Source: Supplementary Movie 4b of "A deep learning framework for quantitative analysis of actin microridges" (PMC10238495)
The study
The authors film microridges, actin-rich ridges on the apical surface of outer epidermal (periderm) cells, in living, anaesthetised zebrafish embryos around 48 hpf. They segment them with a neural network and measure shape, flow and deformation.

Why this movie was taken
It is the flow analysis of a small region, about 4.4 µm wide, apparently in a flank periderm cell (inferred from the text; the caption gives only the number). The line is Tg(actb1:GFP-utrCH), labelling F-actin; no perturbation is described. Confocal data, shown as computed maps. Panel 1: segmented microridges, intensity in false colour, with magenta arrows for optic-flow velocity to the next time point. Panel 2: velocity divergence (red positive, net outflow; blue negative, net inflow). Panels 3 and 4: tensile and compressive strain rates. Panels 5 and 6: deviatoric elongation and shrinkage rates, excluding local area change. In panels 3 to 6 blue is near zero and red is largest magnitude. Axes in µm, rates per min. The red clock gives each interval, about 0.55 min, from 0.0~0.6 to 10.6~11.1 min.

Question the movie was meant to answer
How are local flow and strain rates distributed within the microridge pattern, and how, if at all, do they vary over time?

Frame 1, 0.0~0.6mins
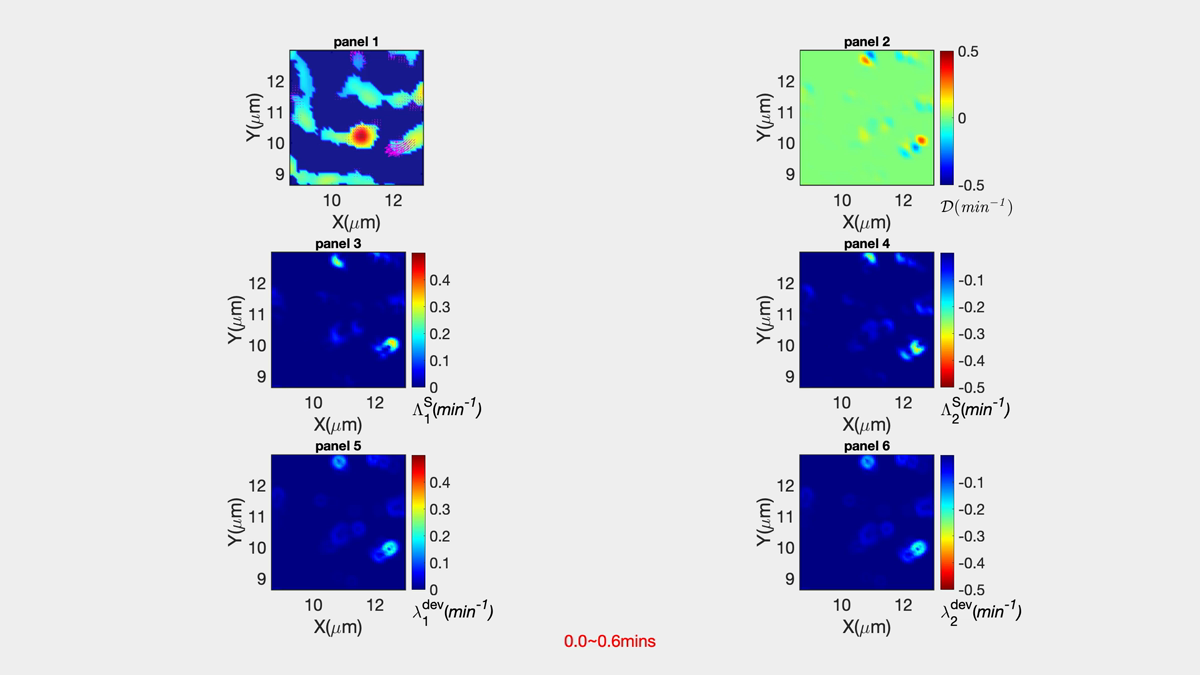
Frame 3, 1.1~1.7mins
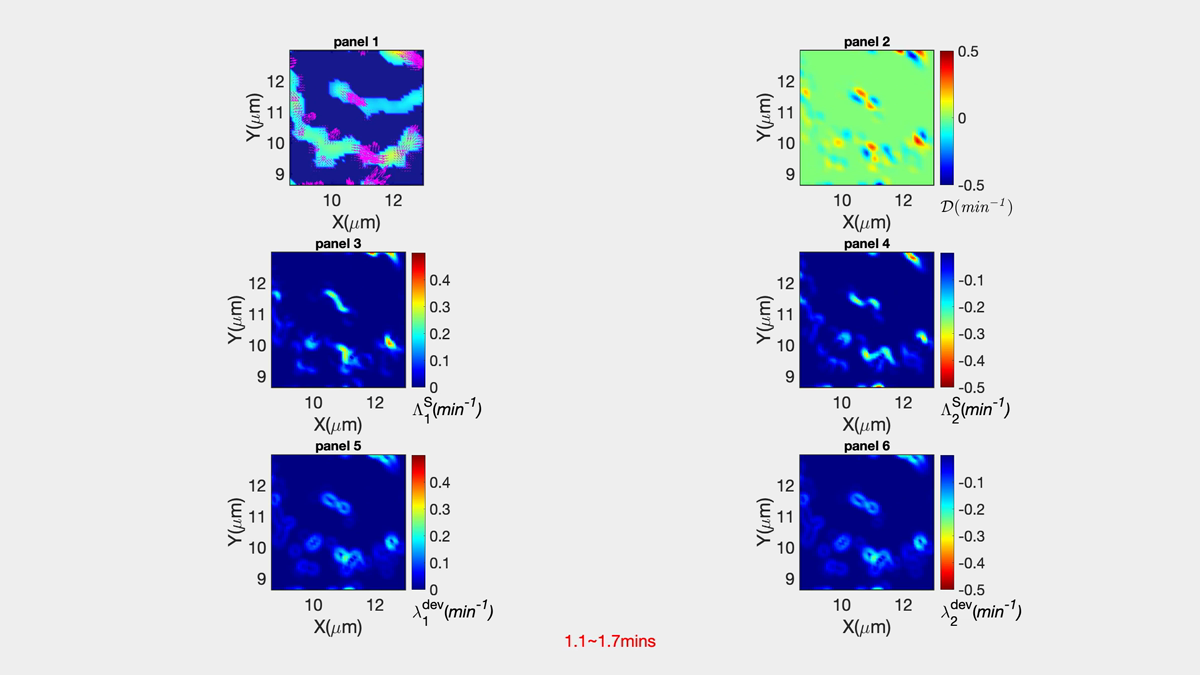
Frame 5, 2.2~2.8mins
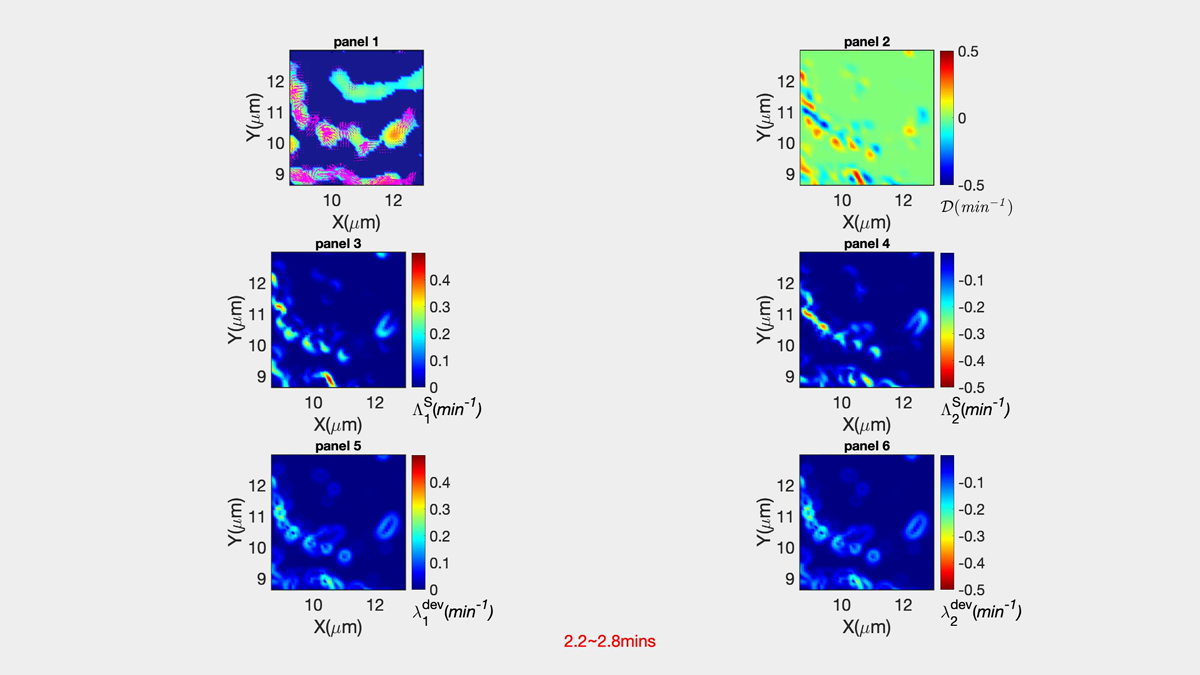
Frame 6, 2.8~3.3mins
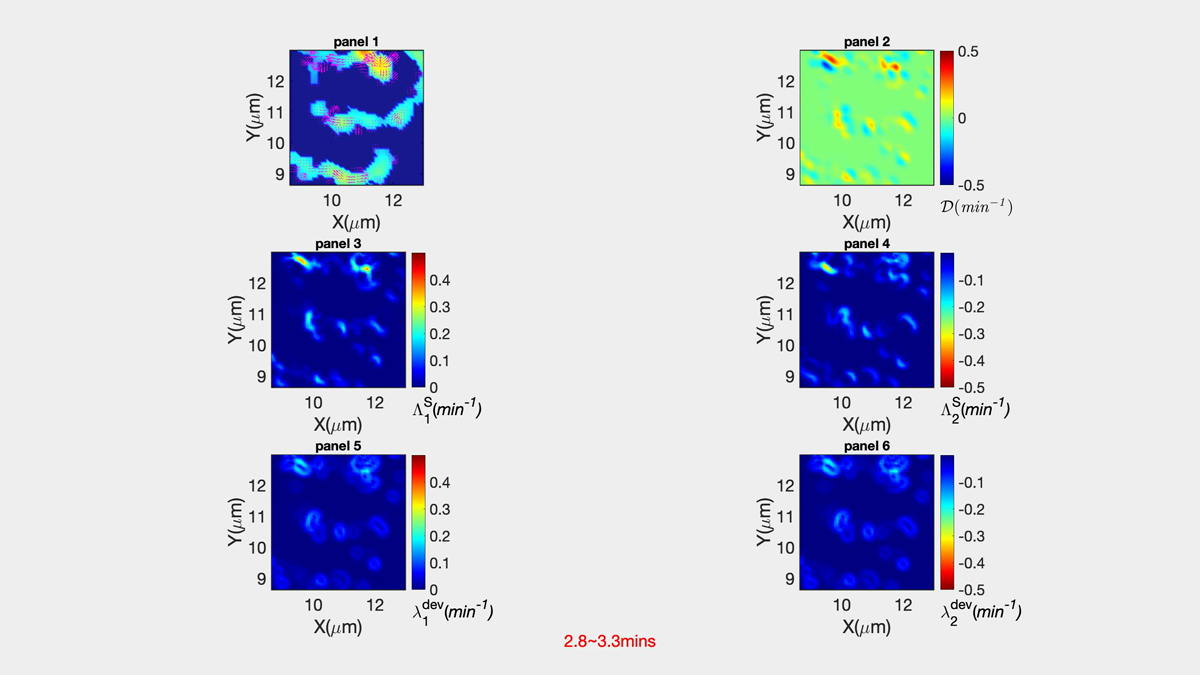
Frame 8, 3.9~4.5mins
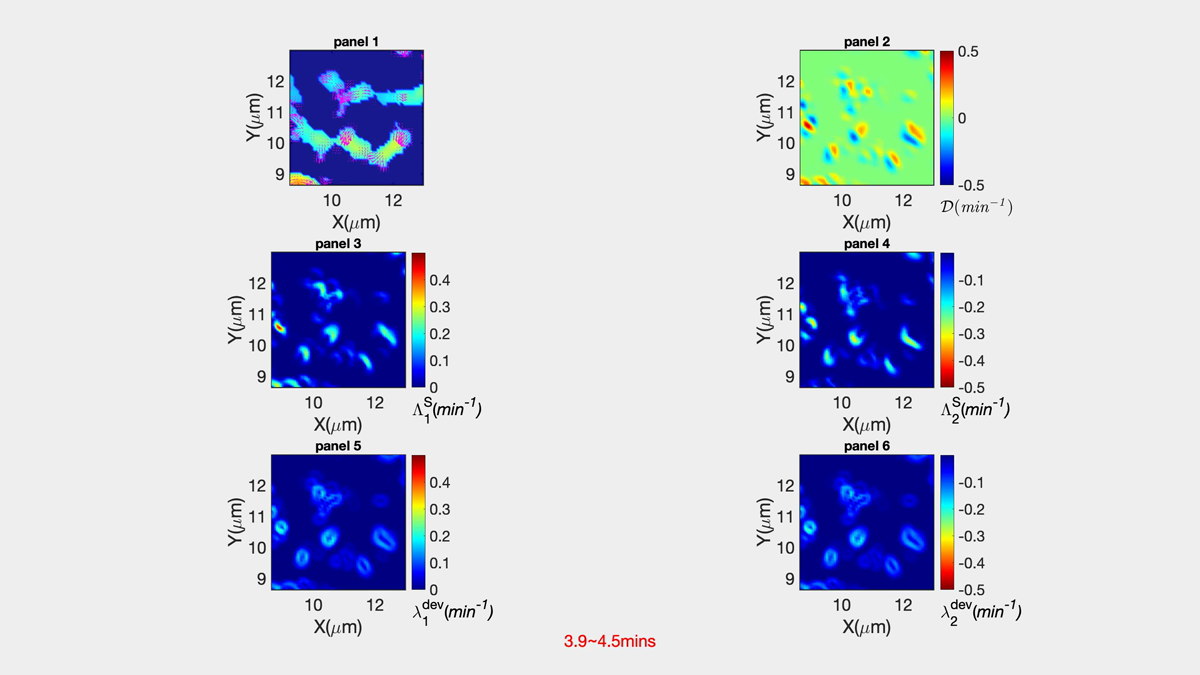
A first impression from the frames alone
The shuffled time order matches an exact file-name sort, and only three intervals compare the wrong moments. Seen and measured in the notes: the pattern at 5.6 min matches 7.2 min, 11.1 matches 0.0, and 5.0 matches 6.1, while labelled neighbours at 5.0–5.6, 5.6–6.1 and 6.7–7.2 match poorly. Inference: if the 21 images were numbered 1 to 21, the displayed order is 10–19, 1, 20, 21, 2–9. That is what a text sort gives when the number is followed by a character sorting after the digits, such as an underscore. This accounts for all three misfits with no free choice. Three real transitions (1 to 2, 9 to 10, 19 to 20) were therefore never analysed, and frames 10, 11 and 13 report flow between moments roughly 10 minutes apart. Any rate averages from this sequence would include them.

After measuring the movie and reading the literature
Microridge movies play images in filename order
Two of the paper's image series appear to play in text-sorted filename order (10-19, 1, 20, 21, 2-9) rather than in time order, so a few intervals compare moments ten or more minutes apart, although this hardly changes the average strain displayed.

What could not be tested comes first: no original file names, timestamps or flow code were available, and my test of which image pair the flow used has no power in Movie 4b itself.

Microridges bend, merge and break over minutes (PMC4309568), so images half a minute apart should look more alike than images ten minutes apart. In Movie 4b they do not always. The first reader proposed that images 1 to 21 were shown in text order: 10-19, 1, 20, 21, 2-9.

In Movie 4a, the same images without arrows, the three junctions the rule calls false correlate 0.39, 0.36 and 0.56 after alignment, and the three pairs it calls missing 0.75, 0.66 and 0.79. The whole cell in Movie 2 leans the same way, with overlap. But the embryo moves: two of the 17 neighbours the rule calls genuine match just as badly (0.39, 0.33), and a rule-free search finds another order. Alone, this series makes the rule likely, not certain.

Movie 3a, a separate yolk cell of 43 frames, decides it. The rule, untuned, names seven false junctions of 42. All seven correlate 0.30-0.41; all 35 other neighbours 0.71-0.85; all seven missing pairs 0.76-0.83. Frames 11, 22, 33 and 38 form a chain, and the last frame continues into the first. A rule-free search recovered the order apart from three small swaps. Supplement text shows unpadded numbers followed by further text; the separator is inferred.

The flow was affected, not just the playback. In Movie 3b the displayed divergence at 7 of 7 false junctions is best explained by the displayed, wrong pair (rank 1-3 of 42) and not the true one (rank 19-41). The correlations are weak, and only one of three versions of the test discriminates. For 4b the same is inferred.

The consequence is small for averages. False intervals show no more displayed strain than true ones (tensile ratio 0.98 in 4b, 0.89 in 3b), so means in these crops move by about 2% or less. Most intervals are genuine neighbours with wrong clock labels. Anything that reads the time axis, such as the 'periodic fluctuations' of Supplementary Fig. 4, would suffer if it used the same list, which is untested. Fig. 5's pair would be genuine but mislabelled.

That intervals of 10-22 min look ordinary hints that the strain measure barely registers elapsed time. With ten such intervals and wide ranges, this is a question, not a result.

The passages read do not mention the order, and no correction was found. This is a data-handling artefact: firm in one series, very probable in the other, unknown in the paper's remaining cells.

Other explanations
1. Real pattern jumps or embryo twitching, about 0.02 for 3a and up to 0.08 for 4a. For: 4b shifts by a median 0.6 um per interval, and 2 of 17 true neighbours match badly. Against: in 3a all 7 breaks fall at the predicted places, the singletons match one another, and the last frame matches the first.

2. A different sort (dot-terminated or zero-based), under 0.01 for 3a. Aligned scores 0.68-0.69 against 0.791. For, weakly: unaligned score in 4a only.

3. Only the movie export was shuffled and flow ran in true order, about 0.03 in 3b. Against: 7 of 7 in the pair test. In 4b the test cannot tell.

4. A few defocused or badly segmented frames, under 0.02 in 3a. Against: the singletons match their predicted partners at 0.76-0.83.

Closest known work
PMC10238495 (source, opened): same movies; treats the displayed order as time. New here: the order, the false junctions and their effect.

PMC4309568 (opened), nearest independent biology: GFP-UtrCH microridges bend, merge and break over minutes, which makes gradual change the expectation. Nothing on frame order.

PMC4994289 (abstract only): Excel gene-name conversion, another silent data-handling error; different data and mechanism.

PMC5686826 (abstract only): wrong sorting of GFF3 files gives wrong rendering; similar in kind only.

Text-sorting of numbered files is a familiar pitfall (established knowledge). Six searches found no correction of this paper.

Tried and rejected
Zero-based and dot-terminated sorts: rejected on aligned scores.

That the errors inflate averages: rejected for the displayed regions; dropping false intervals changes mean tensile strain by under 1% in 4b and about 2% in 3b. Divergence and compressive strain give the same picture: ratios 0.98 and 0.96 in 4b, 0.90 and 0.87 in 3b.

First compressive-strain decode was inverted and redone. Two activity-map tests of which pair was used could not decide. The divergence test discriminates in 3b only with the gradient at the first image, and in 4b with none of three choices.

Movie 5: the one misfit, frame 4 (12.2 min; 0.38-0.51 with all others, while frames 3 and 5 match at 0.77), is position 22, a predicted singleton, if label = position x 0.556 min as in Supplementary Fig. 1. If labels start at zero, as in 3a, the rule points to frame 3, which fits well. Left open; counts neither way.

